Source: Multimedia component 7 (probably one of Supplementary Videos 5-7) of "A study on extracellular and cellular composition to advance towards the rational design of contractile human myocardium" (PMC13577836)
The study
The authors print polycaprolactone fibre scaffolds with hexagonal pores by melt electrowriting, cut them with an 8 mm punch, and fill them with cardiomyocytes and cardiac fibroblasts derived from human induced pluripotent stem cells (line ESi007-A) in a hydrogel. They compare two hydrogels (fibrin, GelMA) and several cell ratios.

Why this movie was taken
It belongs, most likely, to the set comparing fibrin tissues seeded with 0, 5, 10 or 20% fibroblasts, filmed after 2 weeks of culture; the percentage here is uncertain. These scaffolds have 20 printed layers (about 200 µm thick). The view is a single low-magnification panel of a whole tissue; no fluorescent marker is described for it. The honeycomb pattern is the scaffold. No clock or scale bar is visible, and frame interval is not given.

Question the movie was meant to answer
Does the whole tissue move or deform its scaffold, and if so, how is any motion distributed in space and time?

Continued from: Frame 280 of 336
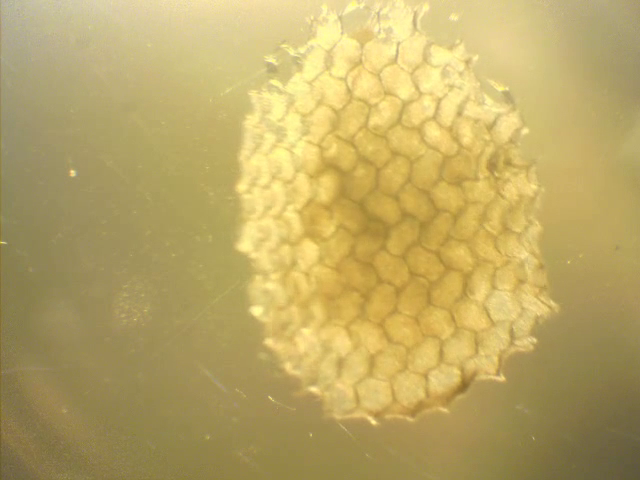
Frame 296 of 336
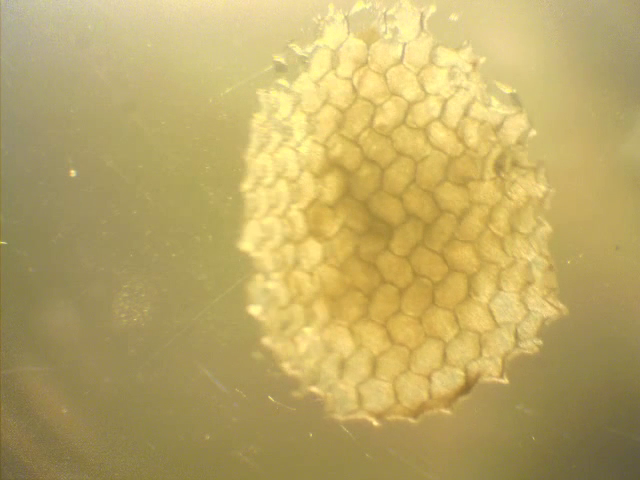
The tissue completes its ninth contraction and springs open. Calcium-activated crossbridges probably pull against the mesh across the coupled cardiomyocytes: the waist is about 20% narrower than at frame 280 by 283-285 and close to 30% narrower by 288-291, with the left flank folded nearly edge-on and central pores buckled. As crossbridges then detach and bent fibres recoil, both flanks release together, leaving the waist about 17-20% narrower at 293 and essentially open at 296.

The lower left flank again darkens before the upper part on the way in, but at 293 the two have brightened by the same fraction. The lower-first order thus belongs to folding and not to reopening, which still fits either earlier local activation or easier bending.

At 296 the central pores, upper end and right flank sit 1-3% of the width further toward the right than at 280, while the lower end moves less than 1% and debris does not move. The tissue takes another turning step about its lower end with this recoil, as it has after each earlier beat. Release follows the last by roughly 36 frames, with peak narrowing undiminished.

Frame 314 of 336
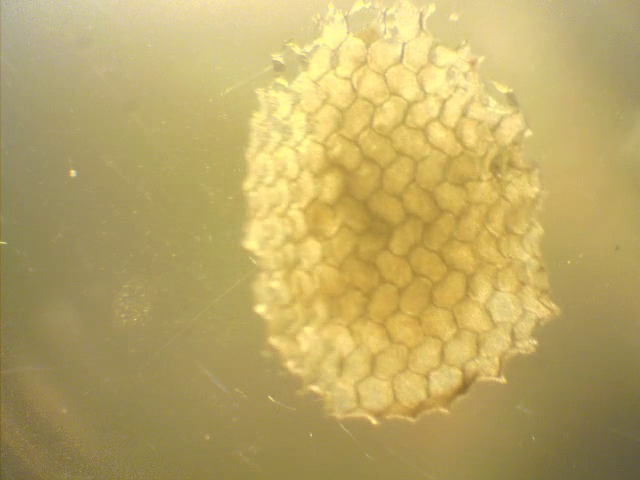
The tissue finishes its ninth relaxation, rests and begins a tenth contraction. From frame 296 the left flank spreads outward by about 1-2% of the waist width, mostly by 302 and nearly all by 305, while central pores, upper end and right flank stay still. This late phase is therefore a little unfolding of the left edge, probably as bent fibres settle against fluid and matrix drag, and the sheet does not swing back from the position it reached on release. The flanks then stay nearly still through 311, in the usual crowded oval.

By 314 both flanks have drawn inward, narrowing the waist by about 5% while the central pores and upper end hardly move. Calcium has probably risen again and restarted crossbridge cycling, with too little shortening yet to buckle the middle. The lower and middle left flank shifts somewhat further than the upper, as at 280, which still fits either easier bending or earlier activation there.

This onset follows the last by about 31-35 frames, close to most earlier cycles, so firing remains self-sustaining with no clear trend.

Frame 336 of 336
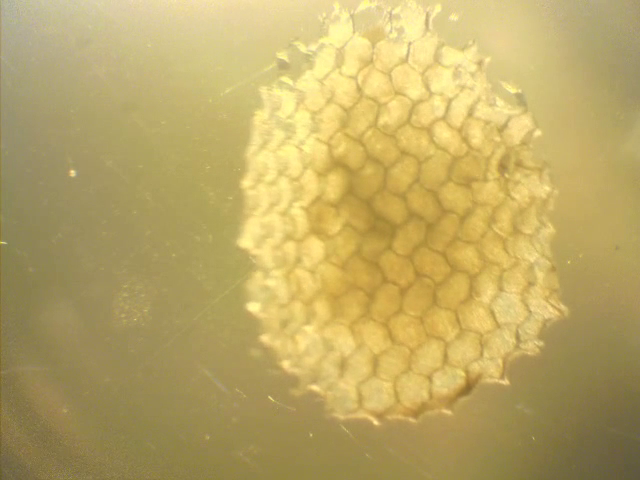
The tissue completes its tenth contraction and returns to rest as the movie ends. Calcium-activated crossbridges probably sustain the pull across the coupled cardiomyocytes: the waist is about 24% narrower than rest by frame 318 and close to 30% by 321. The lower left flank again darkens before the upper part, and central pores buckle while the lower rim stays hexagonal. As crossbridges detach and bent fibres recoil, the waist is about 16% narrower at 325 and 4-5% at 329. The left edge then unfolds by roughly another 3-4% by 332 and settles, with central pores nearly still.

Over the whole movie, ten contractions begin about 33 frames apart on average, with variable intervals but no trend and undiminished peak narrowing. The tissue therefore deforms its scaffold as a coordinated whole, mainly across its short axis and most strongly at the flanks, where curling exaggerates true shortening. Each rest restores nearly the same oval, so beating strain appears largely elastic. Position is not restored: each release turns the tissue by nearly 1 degree about its lower end, about 9 degrees in all. Earlier local activation and the fibroblasts' contribution remain unresolved.

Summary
This engineered heart muscle beats spontaneously. Cardiomyocytes probably fire together through gap junctions; calcium-activated crossbridges pull through the gel, most likely fibrin, on the polycaprolactone mesh, and the bent fibres help reopen it. Frame 1 catches a partly contracted tissue that opens at frame 4. Ten contractions then follow, first visible at about frames 14, 54, 86, 120, 150, 176, 212, 244, 280 and 312, averaging 33 frames apart without a clear trend. In each, the waist narrows by about 25-30%, central pores buckle and the left flank folds nearly edge-on, while length shortens by only about 3%. Release usually comes quickly, and in several beats the left flank then unfolds for up to 10 more frames. The rested shape is always nearly the same crowded oval, so beating strain looks elastic; hexagonal melt-electrowritten meshes can take 35-40% strain before plastic deformation (PMC11442423). The oval itself probably reflects earlier compaction. Position is not restored: with every release the tissue turns a little about its lower end, about 9 degrees by frame 336.

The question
Yes: the whole tissue moves and deforms its scaffold, and the movie shows this clearly. Frames 84 and 336 (rest) against 181 and 256 (contracted) are the best comparison. Motion is concentrated across the short axis and at the flanks, the left moving roughly twice as far as the right at the waist. Central pores shorten across the tissue by only 8-9%, so much of the 25-30% narrowing is curling. The lower rim keeps its hexagons but moves slightly inward each beat. In time motion is pulsed, with both flanks shortening together and rests between. The movie answers only partly how strain is distributed, because curling hides part of the sheet and repeated frames hide activation order. Without a time scale, beat rate is unknown; one tissue of uncertain composition cannot show a fibroblast effect.

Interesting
1. The tissue pivots in steps. Between frames 84 and 336, both rested, its upper end shifts by about 15% of the rested waist width and its lower end by about 3%. Each contraction draws the lower end one way by about 1% while the upper end holds its place across the short axis; each release swings the upper end about 2% the other way, and it stays. Three other whole tissues from the same paper also shift between beats while debris stays still. Uneven contraction with changing grip on the dish could ratchet it along. The steps are certain; the cause is a guess, since fluid flow could contribute. Track it with beating stopped by blebbistatin and under different pacing rates.

2. The lower left flank tends to fold before the upper, relative to its full excursion, in nearly every beat, yet the two reopen together. It may activate earlier, or curl more easily through uneven cell density. I am confident of the pattern, not of the cause. Fast calcium or voltage imaging, with pacing from opposite ends, would separate these.

3. Onset intervals vary, from about 26 to 40 frames, yet peak narrowing hardly changes. Other fibrin-based human engineered heart tissues beat regularly (PMC3197640), so pacemaking here may be irregular, with contraction near a ceiling set by calcium or by folding geometry. My confidence is low, given uneven frame timing. Time-stamped recording with force measurement and paced intervals would test it.

